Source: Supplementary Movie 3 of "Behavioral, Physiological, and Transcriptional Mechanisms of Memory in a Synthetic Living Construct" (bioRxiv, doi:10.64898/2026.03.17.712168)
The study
The authors make basal Xenobots, self-moving balls of tissue grown from Xenopus laevis embryonic ectoderm explants (animal caps), with no nerves or muscles and no genetic editing or sculpting. They move by beating cilia on their surface. The authors test whether they respond to chemicals added to the medium.

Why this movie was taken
It is part of the behaviour tests. One mature day-7 Xenobot (the small dark round body) sits in a channel moulded in agarose, 1 cm wide and 5 cm long, in 0.75X MMR. ATP (0.25 mM final) is added at one end of the channel, away from the Xenobot; the movie covers before, during and after addition. Single view through a dissecting-microscope eyepiece, colour, no fluorescent marker. Time-lapse at one frame every 2 s; by the methods, 1 s of movie is 1 min of real time. No clock or scale bar is seen in the two frames checked. The paper does not explain the blue lines. The dish may be moved by hand, so shifts of the whole field are not Xenobot motion.

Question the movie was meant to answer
Does adding ATP change how the Xenobot moves, and if so, how?

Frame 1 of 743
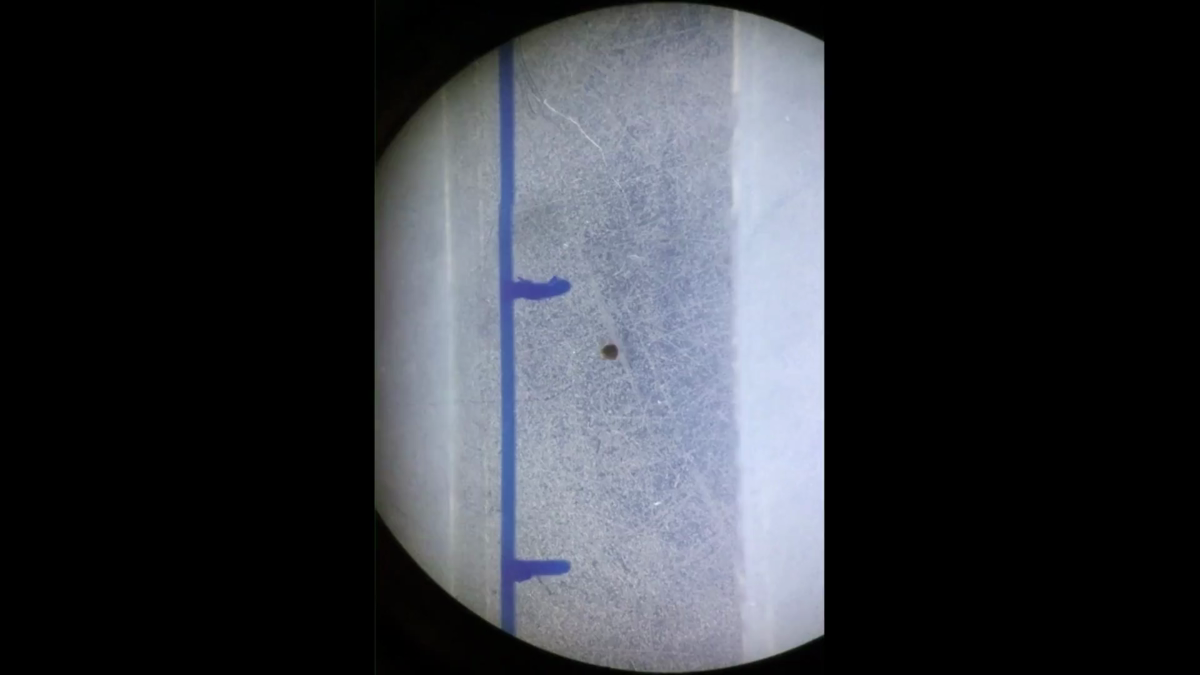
The subject is a ball of frog embryonic ectoderm that has become a free-swimming piece of skin. In *Xenopus*, animal-cap ectoderm typically forms a mucociliary epidermis: multiciliated cells beat, goblet and small secretory cells release mucus and signals, and ionocytes regulate ions. With no nerves or muscles, the Xenobot's thrust must come from cilia, and its path from how the ciliated cells are distributed and which way they beat. An uneven arrangement would favour turning or circling.

The experiment probes whether this tissue senses extracellular ATP, a common signal of cell stress or damage. In other ciliated epithelia, ATP acts on purinergic receptors, raises intracellular calcium and often speeds ciliary beating. Whether that happens here, and whether it alters speed, turning or direction, is the open question. Diffusion across centimetres takes many hours, so a response within this movie of about 25 minutes would probably need bulk flow to carry ATP to the Xenobot.

The Xenobot now appears compact and intact, a rounded, opaque body well clear of the channel walls, its darkness probably due to pigment and yolk. This should be the pre-ATP baseline, but one frame cannot show whether it is moving, and individual cilia are not resolved.

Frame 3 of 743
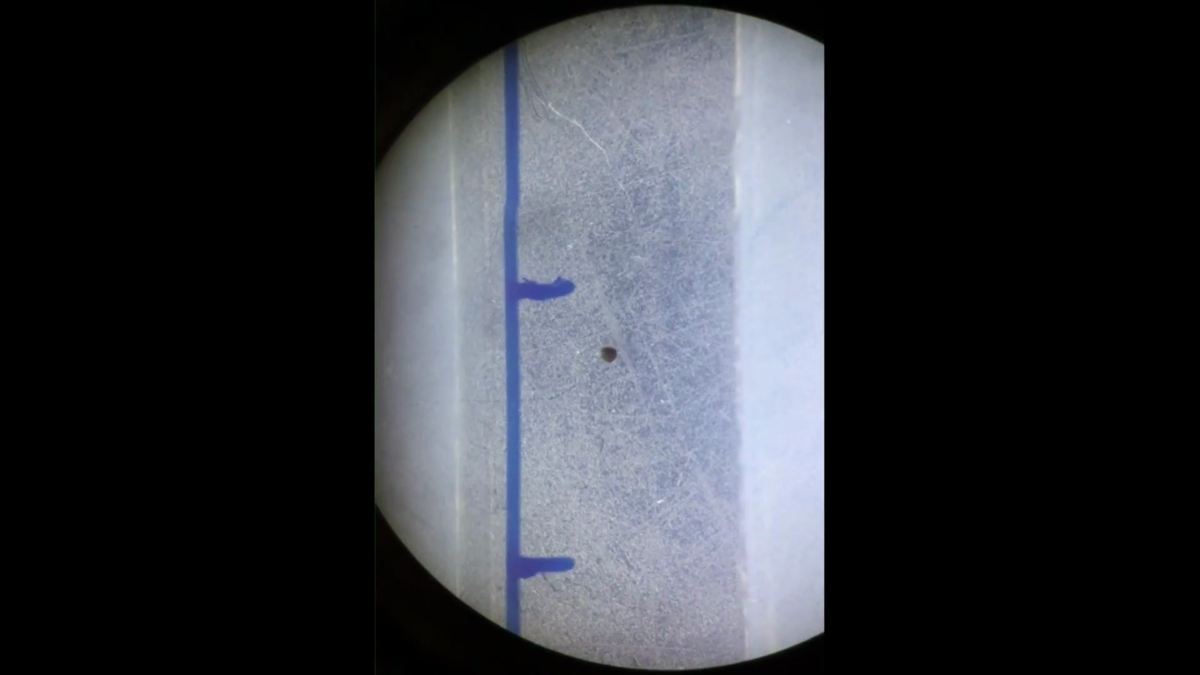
The Xenobot is probably already swimming in what should be the period before ATP reaches it. Over these 4 seconds it moves by roughly a third of its own diameter relative to nearby scratches on the dish, mostly toward the marked side of the channel. The whole field shifts the opposite way, so this is not simply the dish being moved, although parallax between the body and the dish floor could account for part of it.

Taking the channel as 1 cm wide, the speed is a few tens of micrometres per second, plausible for a ciliated tissue ball. Its silhouette also changes from rounded to slightly pointed on one side. An irregular body rolling or turning under uneven ciliary thrust would do this, while a contraction is unlikely without muscle.

One short step cannot separate propulsion from passive drift in moving medium. A sustained or curving path would favour cilia. Nothing here indicates a response to ATP.

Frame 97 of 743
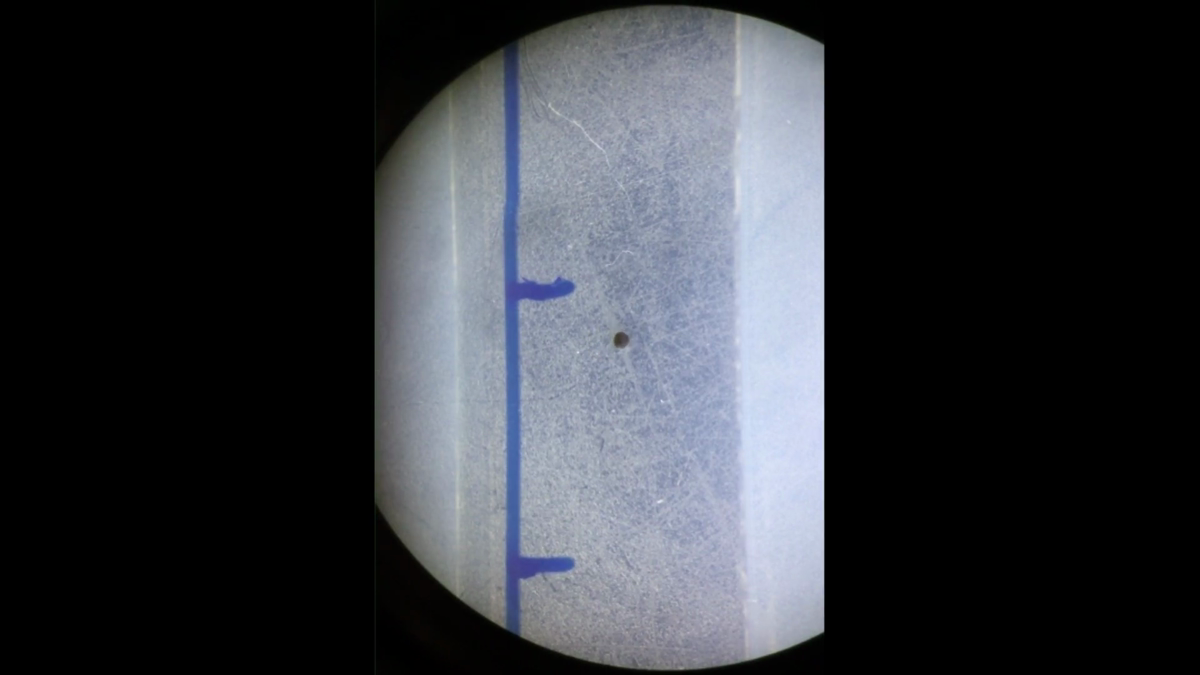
The Xenobot is swimming in tight circles, so its cilia seem to give steady thrust with a built-in turning bias. Over about 3 minutes it keeps returning to the same small loop in mid-channel, a little over 1.5 body diameters across, and the loop's centre barely moves. The step toward the marked side noted earlier was therefore part of a loop, not the start of travel that way.

Each clockwise lap takes about 70 seconds, at roughly 40 µm/s. Repeated loops around a fixed centre argue against passive drift, and the dish itself stays still. The likeliest cause is uneven ciliation or beat direction: if one side pushes harder, a rigid body swims in a circle. The body turns as it goes, at about 5 degrees per second, the same rate as its heading, so its thrust stays fixed relative to its own tissue.

This regular circling looks like baseline behaviour, with no clear change in path to suggest an ATP response.

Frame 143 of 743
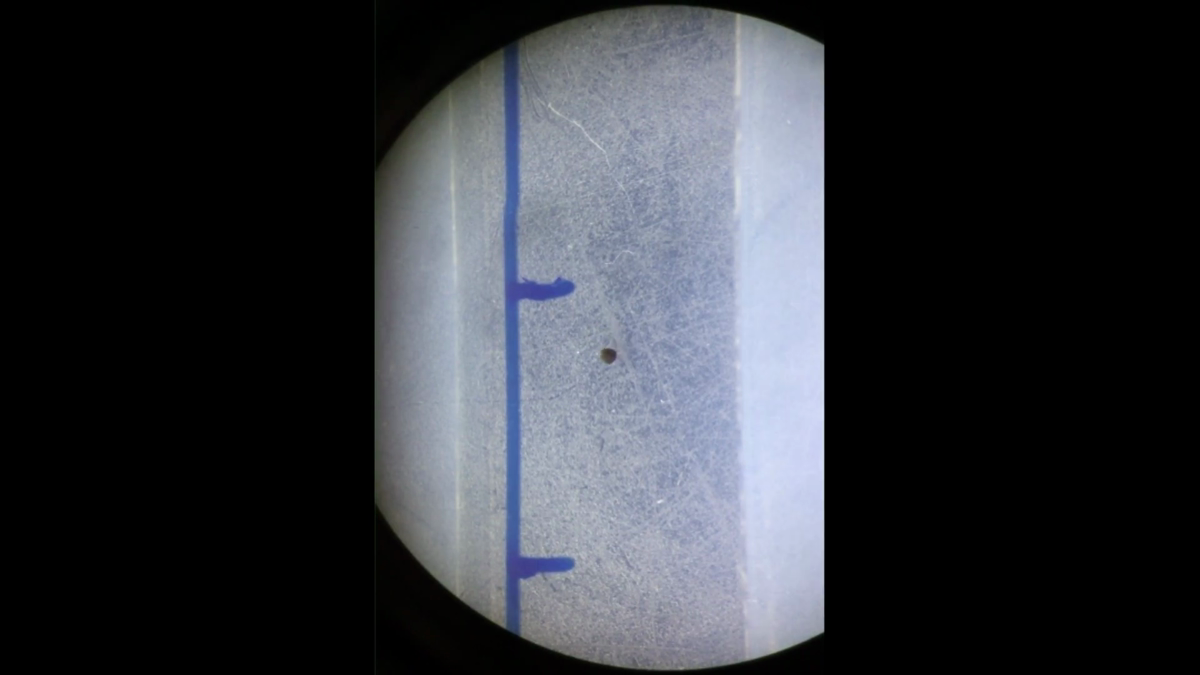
The Xenobot keeps its circling gait, completing slightly more than one lap, clockwise in this view, over these 92 seconds. It returns almost exactly to points it passed about 76 seconds earlier, on a loop still less than two body diameters wide. Laps have lengthened slightly, from about 70 seconds at the start, mostly because turning is a little slower and the loop a little wider; speed stays near 40 µm/s.

The tight retracing says that thrust and turning torque stay nearly constant. That is expected if multiciliated cells beat steadily in fixed positions and directions on a stiff tissue ball, the asymmetry acting like a locked rudder. The body supports this by rotating once per lap, so that roughly the same face leads throughout and the same outline comes back after each lap.

No pause, sprint or drift of the loop suggests a response to ATP, and its addition is not visible here. This lap gives a regular reference for judging later changes in period, radius or loop position.

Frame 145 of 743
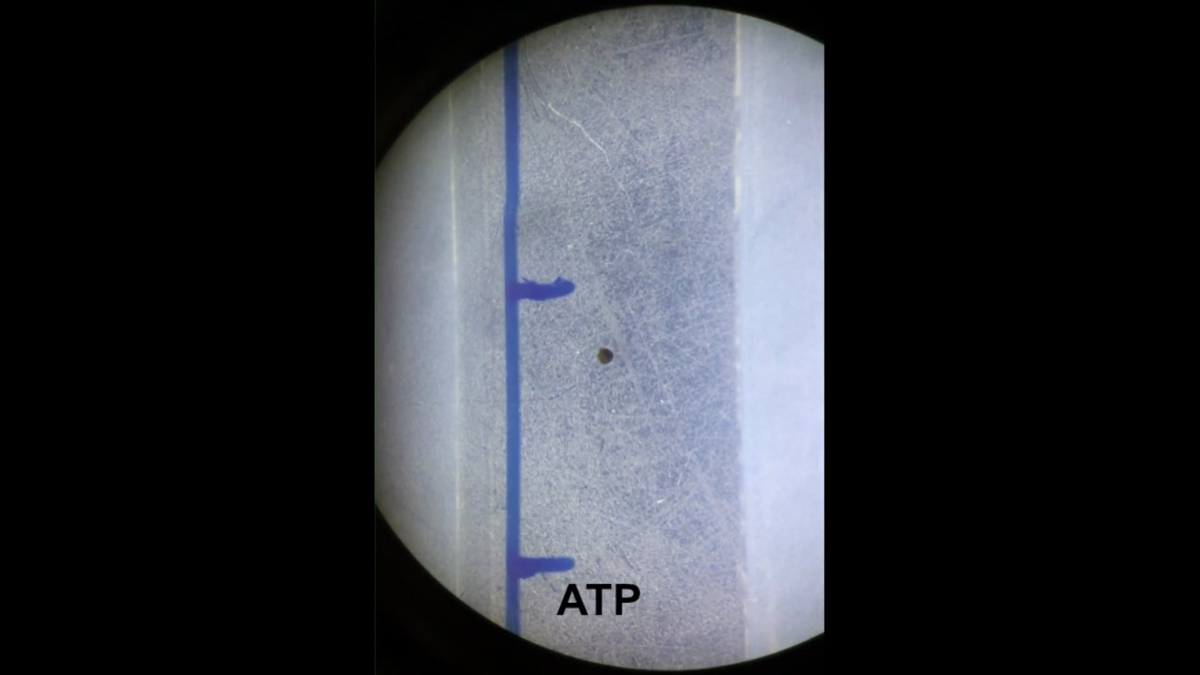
The Xenobot swims on as before while the experiment passes from baseline to ATP exposure. The "ATP" caption appears about 4 min 45 s into the movie and presumably marks the addition, toward the captioned end, though no pipette or plume is visible. In these 4 seconds the body advances about a quarter of its diameter toward the marked side, or roughly 30-35 µm/s, close to its circling speed.

No chemical response is expected yet. In 4 seconds, diffusion would carry ATP only some tens of micrometres, and the captioned end is at least 8 mm away. The surface cells are therefore probably still in ATP-free medium, with their cilia beating at the baseline rate. Pouring or pipetting could push fluid along the channel much faster, but the body is not visibly swept along it. An early change in the path could be mechanical, whereas a delayed, lasting change in speed or turning would better suit ATP sensing.

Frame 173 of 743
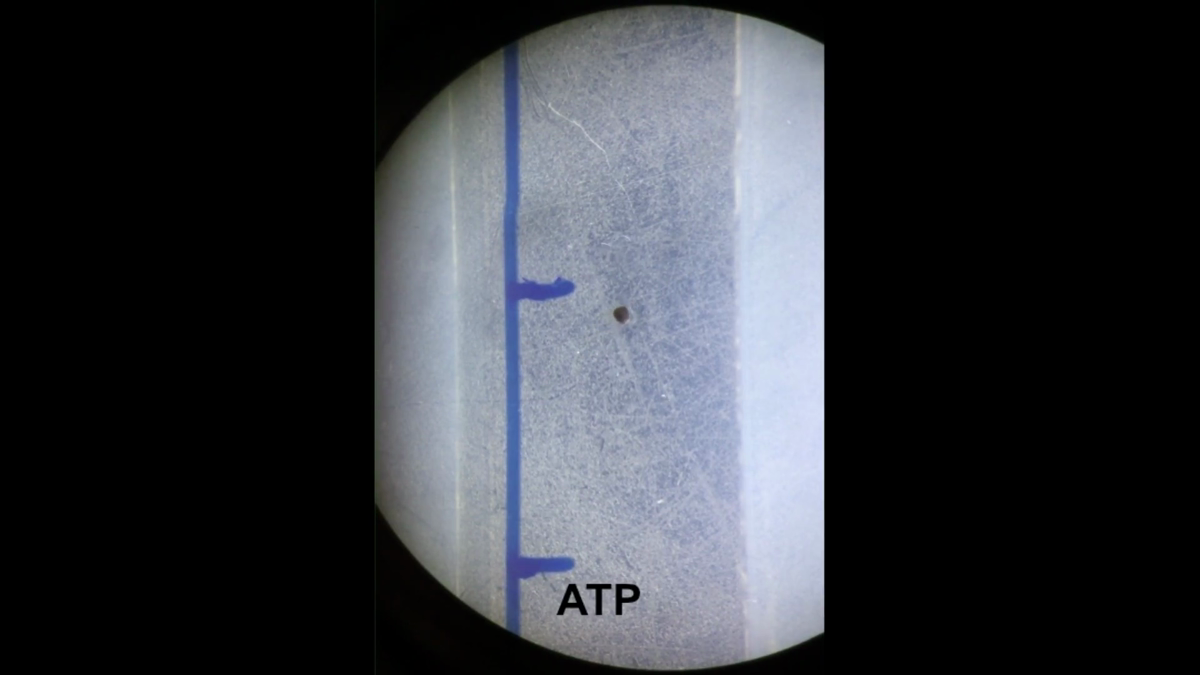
The Xenobot is still turning clockwise, but its loop has stretched and shifted away from the captioned ATP end. It curves toward the marked side, then away from the ATP end, then back across the channel, spanning nearly 3 body diameters along the channel against less than 2 for baseline loops. That it has not closed the loop in 56 seconds means little, since a baseline lap takes longer.

Speed averages just under 40 µm/s, so there is no overall sprint. It reaches about 50 µm/s on the way away from ATP, no faster than the quickest part of earlier laps, but falls to about 23 µm/s while crossing, below any baseline lap.

A current from the addition is part of the cause: a resting speck nearby starts moving within about 10 seconds of the caption and drifts more than 1 mm away from the ATP end, and a fine strand farther on follows. The body is also carried about 50 degrees off the direction its leading face normally takes. Its own rotation, however, drops from about 5 to 2 degrees per second, which a uniform current would not cause. A shearing flow could do so, and so could purinergic signalling that alters the beat on part of the surface; one partial loop cannot separate them.

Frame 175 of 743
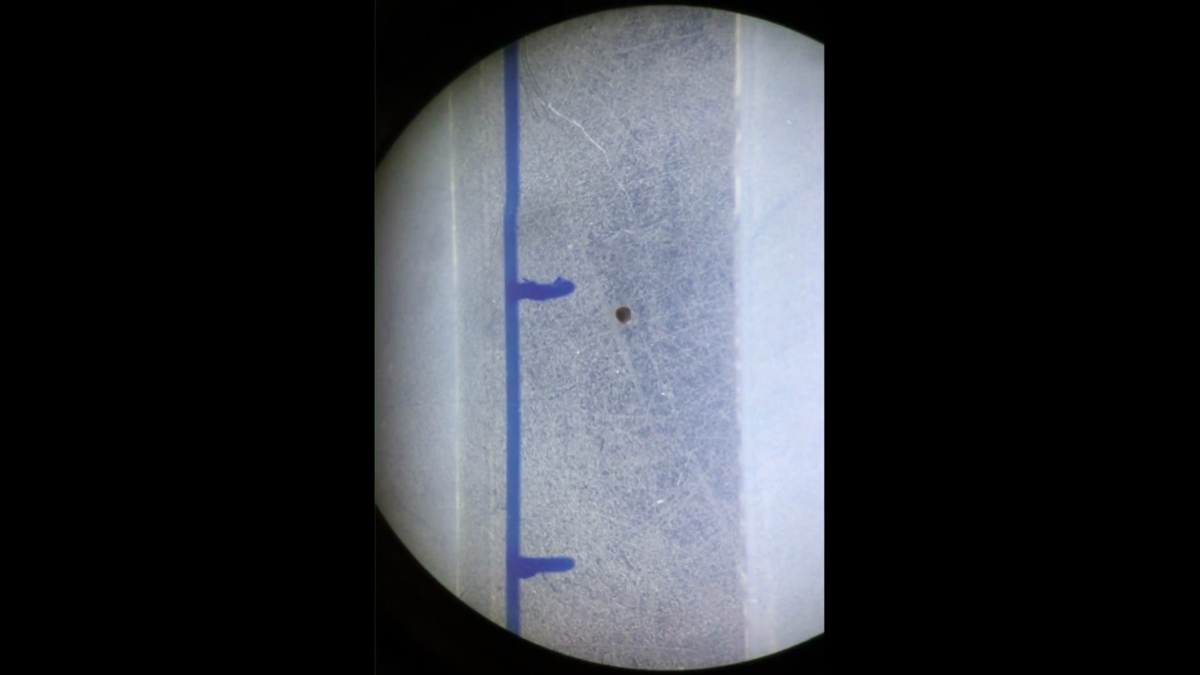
The Xenobot has genuinely slowed, creeping across the channel away from the marked side by little more than an eighth of its diameter in 4 seconds. That is nearly 20 µm/s, little more than half of the slowest pace on any baseline lap. It caps a steady decline over the past 20-30 seconds, so it is not just one imprecise step. The body is still rotating clockwise at about 2-3 degrees per second, so some ciliary torque probably remains.

The "ATP" caption is now gone after about a minute. It probably marked the addition step; its disappearance does not mean ATP has left the medium. Nor has the medium settled: the loose strand farther along the channel is still drifting away from the ATP end, at roughly the Xenobot's own baseline pace. Because that drift runs along the channel and the body is moving across it, simple transport by the current does not explain the slowing. Weaker or less coordinated beating would, as would drag against the floor. If the addition current caused the displacement alone, the loop should tighten to its baseline size at a new position once the drift fades.

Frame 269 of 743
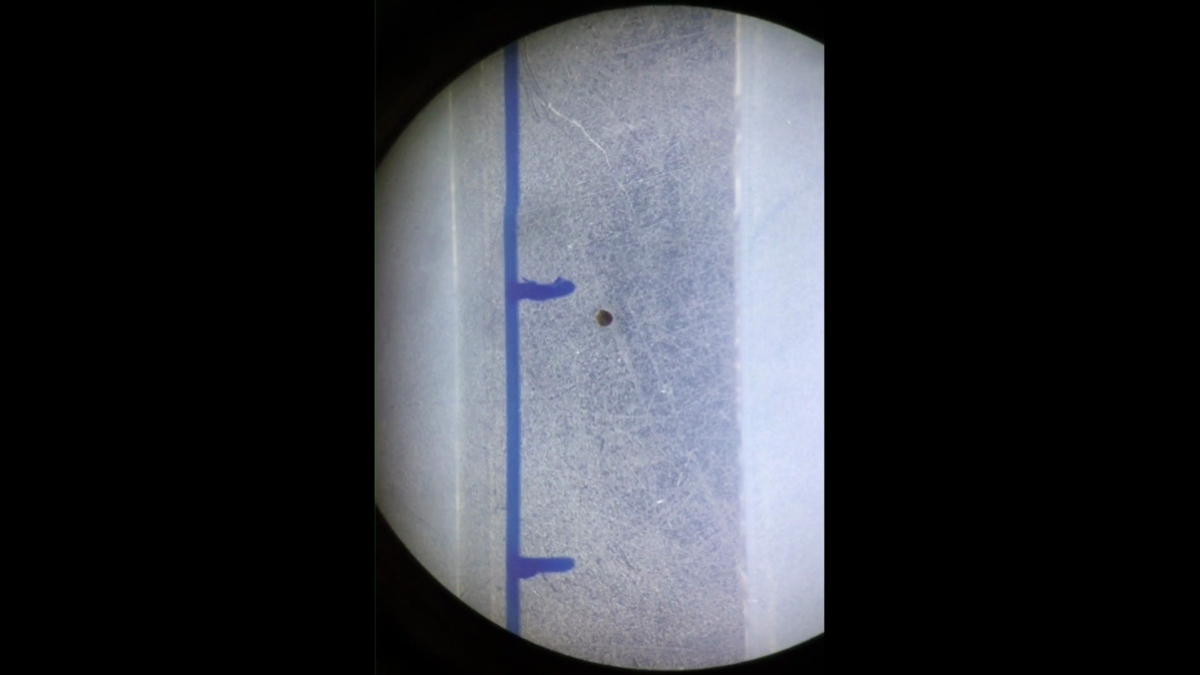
The Xenobot has stopped, abruptly and after a brief rally. Following the slow crossing it turned clockwise again at 5-6 degrees per second, moved slightly back toward the ATP end against the drifting medium, and ran toward the marked side at up to 40 µm/s, its full baseline pace. Within about 10 seconds it then fell to a faint creep, and by 2 minutes after the ATP caption appeared it was completely still. It has stayed so for more than two minutes, longer than a baseline lap.

So small a body has almost no glide, so its thrust was either lost or resisted within seconds. Slow exhaustion of the cilia fits poorly. A drifting speck near the body came to rest at about the same moment, but a strand farther on keeps drifting at about 15 µm/s. A fading current alone is a weak explanation, since this body circled steadily in still medium.

Purinergic signalling could have uncoordinated the cilia. Companion recordings from this study favour that over arrested cilia: in other ATP-treated samples the cilia still beat and beads still stream around a motionless body. ATP-triggered mucus, as P2Y2 receptors drive in airways [PMC8151306], or snagging on the floor could also hold it. The tracers here had moved only about 2 mm by the stop, so ATP from the captioned end would need a faster, unseen stream to arrive this soon.

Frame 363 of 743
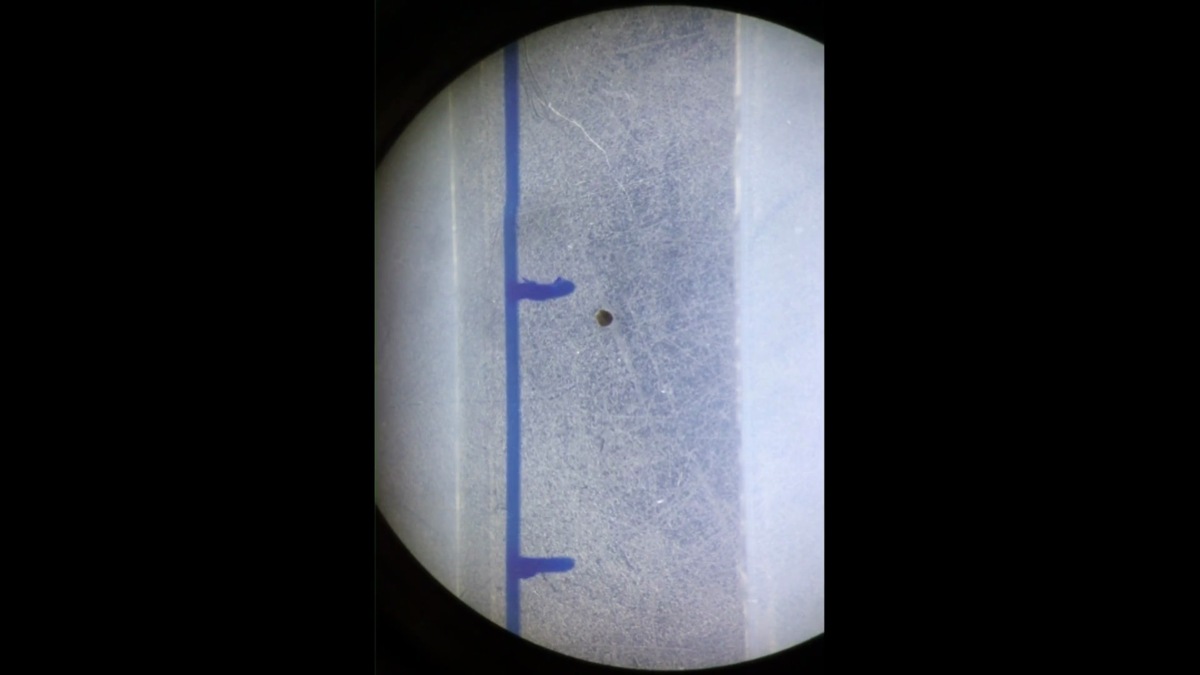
The Xenobot stays stopped: for another three minutes or so it neither travels, turns nor rocks, keeping the same place and the same outline, with a slightly pale edge facing the same way. The stop has now lasted about five minutes, the time of roughly four baseline laps, so it is a lasting state rather than a brief pause.

The loose strand farther along the channel still creeps away from the ATP end at about 6 µm/s while the body does not shift at all. If the strand reports flow at the body's depth, the body is not simply suspended without thrust; it must be resting on or held by the floor. Persistence also means that a single short calcium pulse would probably have faded by now, so any purinergic effect must be sustained or have triggered a slower downstream change. Cilia could still be beating, with their pushes cancelling out or too weak to overcome floor contact or mucus; the absence of even slight rocking makes weak, loose tethering less likely. The tissue stays compact, with no visible shedding or break-up, so gross damage is not evident. One animal without a vehicle control cannot prove that ATP caused the stop.

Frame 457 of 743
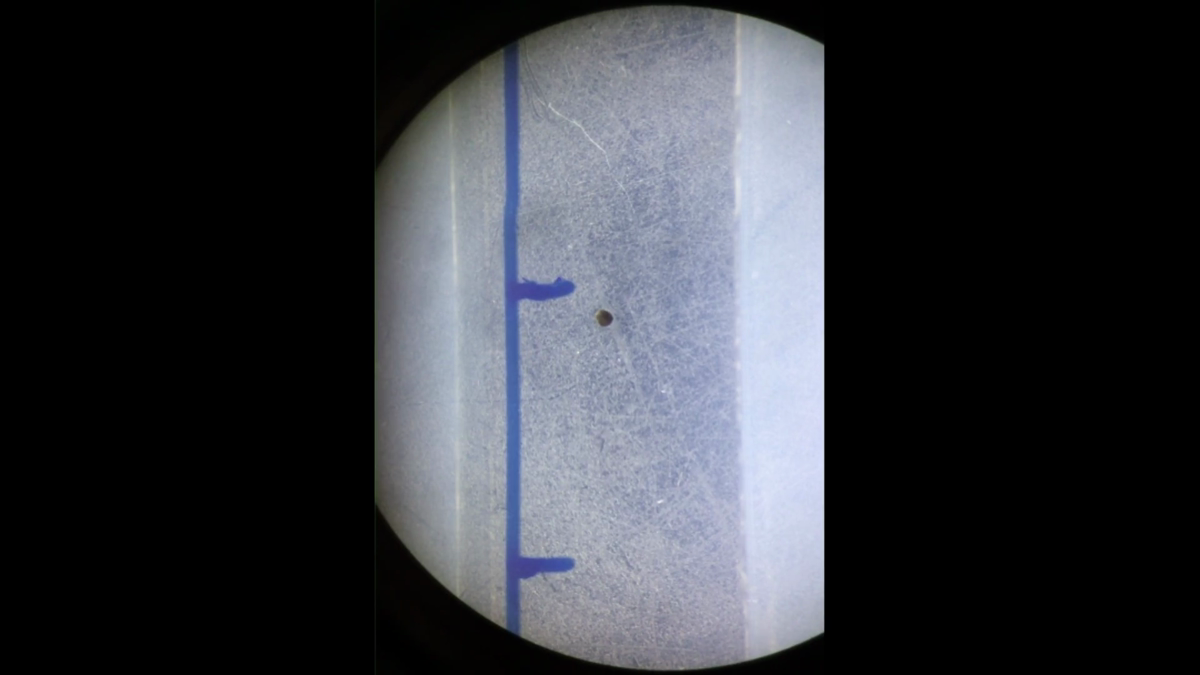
The Xenobot stays arrested for another three minutes or so, with no net travel or convincing rotation. The small difference in its outline is within the image flicker. The stop has now lasted about eight and a half minutes, roughly seven baseline laps, and reaches more than ten minutes past the ATP caption.

The stillness itself needs little holding force. A yolk-laden ball is probably denser than the medium, so once ciliary thrust drops it could simply settle and rest on the floor by its own weight and friction. That makes a mucus anchor possible but unnecessary.

Persistence without recovery suggests that the cells have not adapted, if ATP is the cause. In other tissues, surface ectonucleotidases break ATP down, but a channel dosed to 0.25 mM would be a large reservoir, and adenosine, a breakdown product, can also signal. Damage to the cilia remains possible, although the body still looks compact.

